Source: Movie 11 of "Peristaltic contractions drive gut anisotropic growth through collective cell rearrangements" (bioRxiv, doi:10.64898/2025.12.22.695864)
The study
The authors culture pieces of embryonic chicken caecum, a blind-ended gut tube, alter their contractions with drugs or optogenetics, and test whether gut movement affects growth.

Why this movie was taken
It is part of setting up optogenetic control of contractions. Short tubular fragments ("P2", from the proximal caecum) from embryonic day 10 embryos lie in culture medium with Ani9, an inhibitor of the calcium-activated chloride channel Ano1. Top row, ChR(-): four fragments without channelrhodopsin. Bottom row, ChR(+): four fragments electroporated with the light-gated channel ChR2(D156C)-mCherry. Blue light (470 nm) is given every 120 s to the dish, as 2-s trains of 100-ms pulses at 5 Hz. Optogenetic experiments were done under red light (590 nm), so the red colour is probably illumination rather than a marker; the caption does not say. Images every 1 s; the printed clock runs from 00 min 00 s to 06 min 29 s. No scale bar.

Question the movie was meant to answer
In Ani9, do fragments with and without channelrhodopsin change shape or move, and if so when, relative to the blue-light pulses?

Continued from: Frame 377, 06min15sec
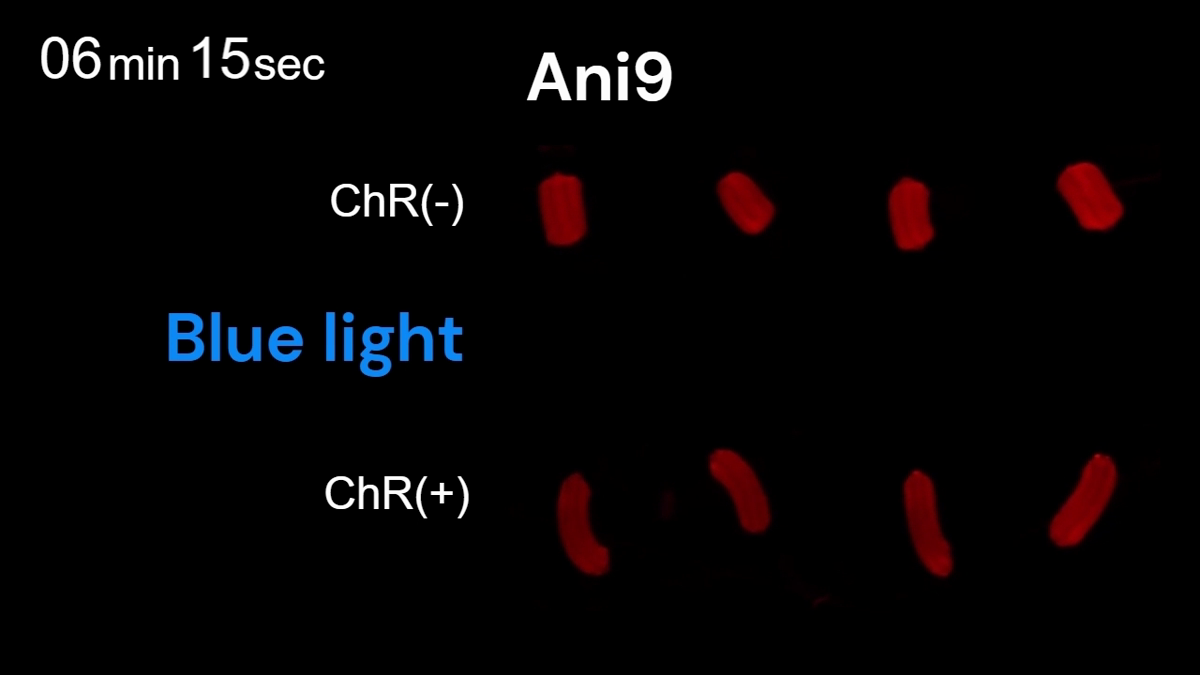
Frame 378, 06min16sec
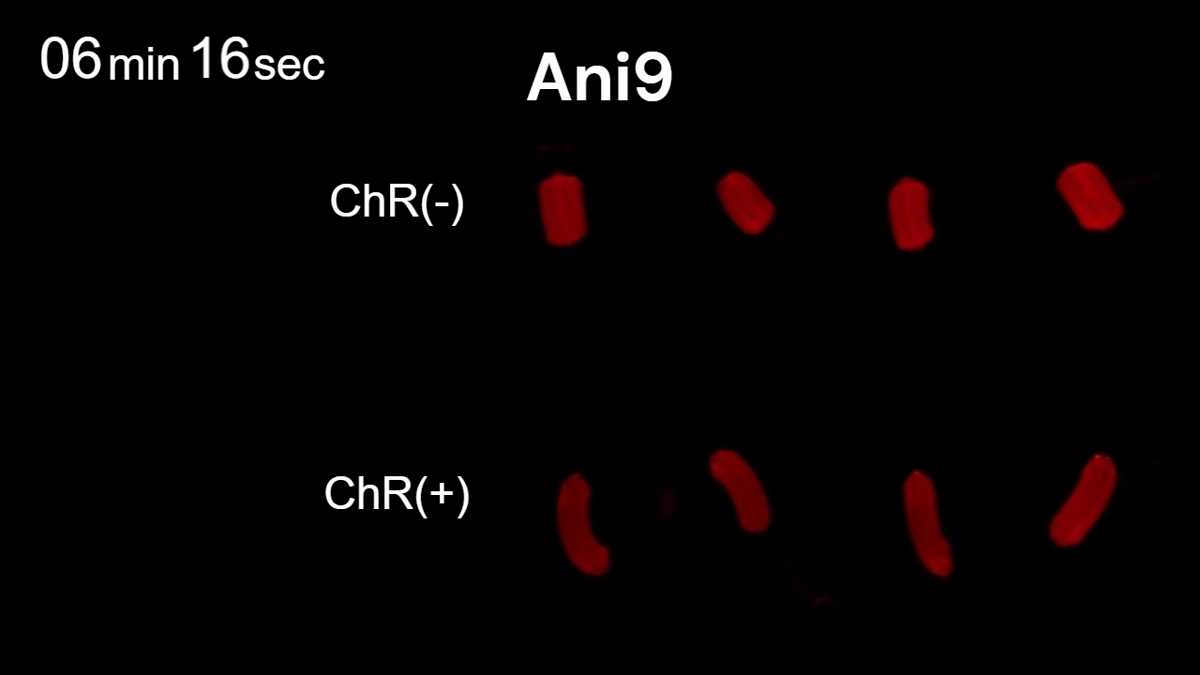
The circular muscle of the ChR(+) tubes is just past the peak of its fourth squeeze: over this second the leftmost and third tubes stay close to fully slim, long and bent, while the second gives back nearly a tenth of its extension and the rightmost a few percent. The ChR(-) tubes remain at rest. The light label has gone, but the muscle does not let go all at once with it. That matches the third squeeze, and since the label outlasts the stated 2-s train, its disappearance probably does not mark the end of stimulation.

The second tube was also first to ease after earlier squeezes, so its shorter plateau looks like a property of that tissue. Calcium still to be cleared, myosin still phosphorylated or D156C channels still open could each sustain the plateau in the slower tubes, and one second of shape cannot separate them. After the earlier squeezes about half of the recoil came within roughly 10 s, so if calcium removal and myosin dephosphorylation keep the same pace, all four tubes should shorten and widen clearly before the movie ends at 389 s.

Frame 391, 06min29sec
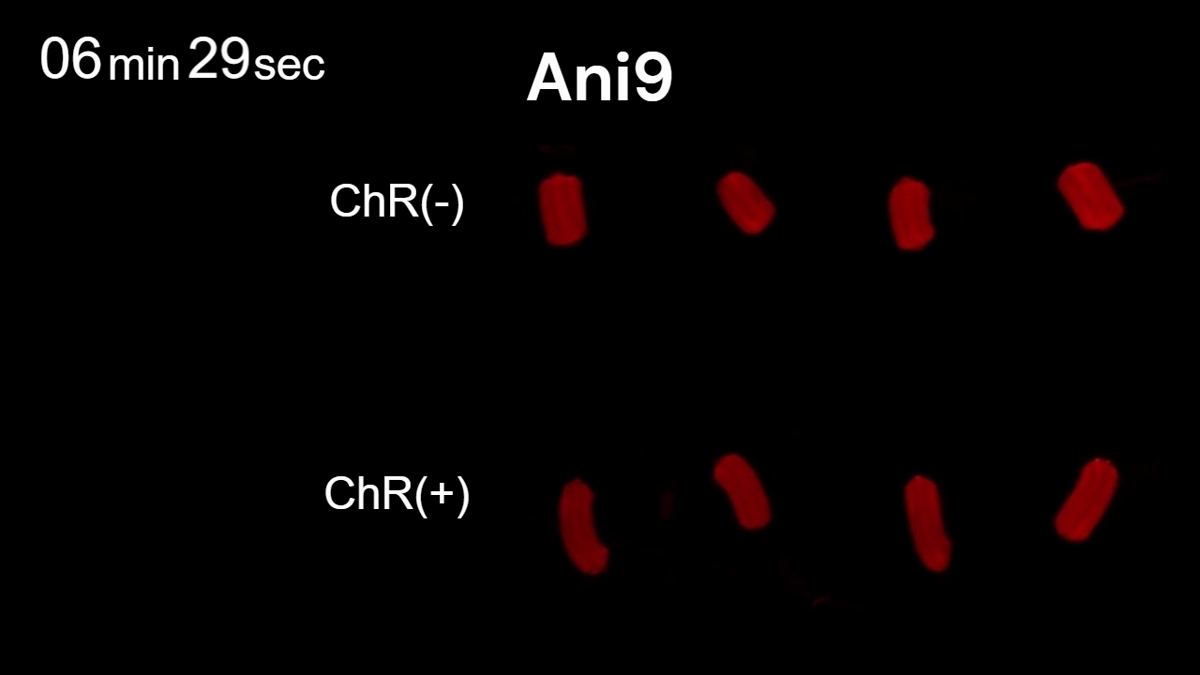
The circular muscle of all four ChR(+) tubes releases its fourth squeeze, so the tubes shorten, widen and lose some bend. Release is already clear by 378 s in the second and rightmost tubes, about half complete overall by 384-385 s, and then slows toward 389 s. This early part follows the pace of the previous relaxations tube by tube, which suggests that calcium removal and myosin dephosphorylation still keep up after four rounds. The movie stops about 16 s after the squeeze began, with the tubes still 7-9% longer than at rest; earlier recoveries needed nearly the whole two minutes, so most of the slow recoil goes unrecorded.

The ChR(-) tubes stay still, as they have throughout. In Ani9, only channelrhodopsin-bearing tissue visibly contracted, once per light train and without contractions between trains. Light therefore probably replaces the pacemaker by depolarising cells downstream of, or independently of, Ano1. This movie has no Ani9-free dish, but in the study's Movie 10 ChR(-) fragments contract repeatedly without the drug and not with it, so the silence is probably Ani9's doing. Shape alone cannot identify which cells the light excites.

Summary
In embryonic gut, pacemaker cells are thought to use Ano1 to depolarise smooth muscle, which then admits calcium and contracts. Here Ani9 should block Ano1, and blue light depolarises whichever cells carry ChR2(D156C). All eight fragments rested at first. After light labels at 11, 131, 252 and 370 s, all four ChR(+) tubes became about 17-23% longer, 10-14% narrower and more bent, visibly by 13, 133, 252 and 373 s. Circular muscle probably squeezed a nearly incompressible wall, pushing it out lengthwise. Each squeeze developed within 1-3 s and held for only a few seconds. Release was slower: half of the extension was lost 6-15 s after the peak, each tube keeping its own pace, but a tail followed and about a tenth remained after 50-65 s, probably as calcium was cleared, myosin was dephosphorylated and the wall recoiled. The tubes returned to within about 1% of resting length at 128, 234 and 357 s; the fourth recovery was incomplete at 389 s, with the tubes still 7-9% long. ChR(-) tubes stayed still throughout. Light therefore acted as a substitute pacemaker, and four squeezes of equal size show no fatigue at this interval. The authors report that blue light fails in nifedipine, so the response probably needs calcium entry through L-type channels.

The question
In Ani9, ChR(+) fragments contract once per blue-light train, and ChR(-) fragments do not visibly move. The movie answers this clearly: all four ChR(+) tubes responded to all four trains, as comparison of 11 with 14 s, 131 with 134 s, 249 with 254 s, and 370 with 375 s shows, while ChR(-) lengths stayed within about 1.5%. Movement became visible 0-3 s after the label; that spread probably reflects imprecise labelling, so the exact delay is only partly resolved. Between trains neither group contracted; the ChR(+) tubes only crept back to rest, a further 1.4-2.1% over 76-128, 185-234 and 307-357 s. This movie has no Ani9-free dish, but in the study's Movie 10 four ChR(-) fragments without the drug contracted 7-12 times each in about six minutes and four in Ani9 not at all, so Ani9 probably causes the silence. Very weak twitches could be missed.

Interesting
1. The ChR(+) tubes lengthen by about a fifth as they narrow. Circular muscle probably dominates, so each contraction may stretch the gut along its axis, as described for chick gut (PMC8206791); longitudinal muscle is barely distinguishable in chick intestine even at embryonic day 12.5 (PMC12680748). The shape change is certain, the muscle layer likely. Testing: image labelled circular and longitudinal muscle in the caecum, and track surface beads to measure strain.

2. Relaxation has a fast phase and a tail lasting a minute or more. Drug-free spontaneous contractions in Movie 10 are smaller (about 11-12% longer) and most isolated ones half-relax in about 5-6 s, so slow D156C closing may prolong the light-driven squeeze, although size and tissue also differ. The tail matters for pacing: in the study's Movie 9, trains 30 s apart reached a ChR(+) fragment in Ani9 before it had recovered, and its added lengthening fell from about 16% to 4-8%. The time course is clear, the mechanism a guess. Testing: record voltage and calcium during contraction, close the channels early with yellow-red light (checking whether the 590-nm imaging light already does so), and compare with a fast-closing channel.

3. All four ChR(+) tubes bend more with each squeeze, by a similar amount every time; the leftmost bows furthest and the third increases most in proportion. Force or stiffness may be uneven around the wall, through patchy electroporation, the mesenteric side or existing curvature. The repeated bend is clear, its cause unknown. Testing: map mCherry and muscle around each tube, then compare with bend direction and with fragments stimulated by uniform depolarisation, such as high potassium.

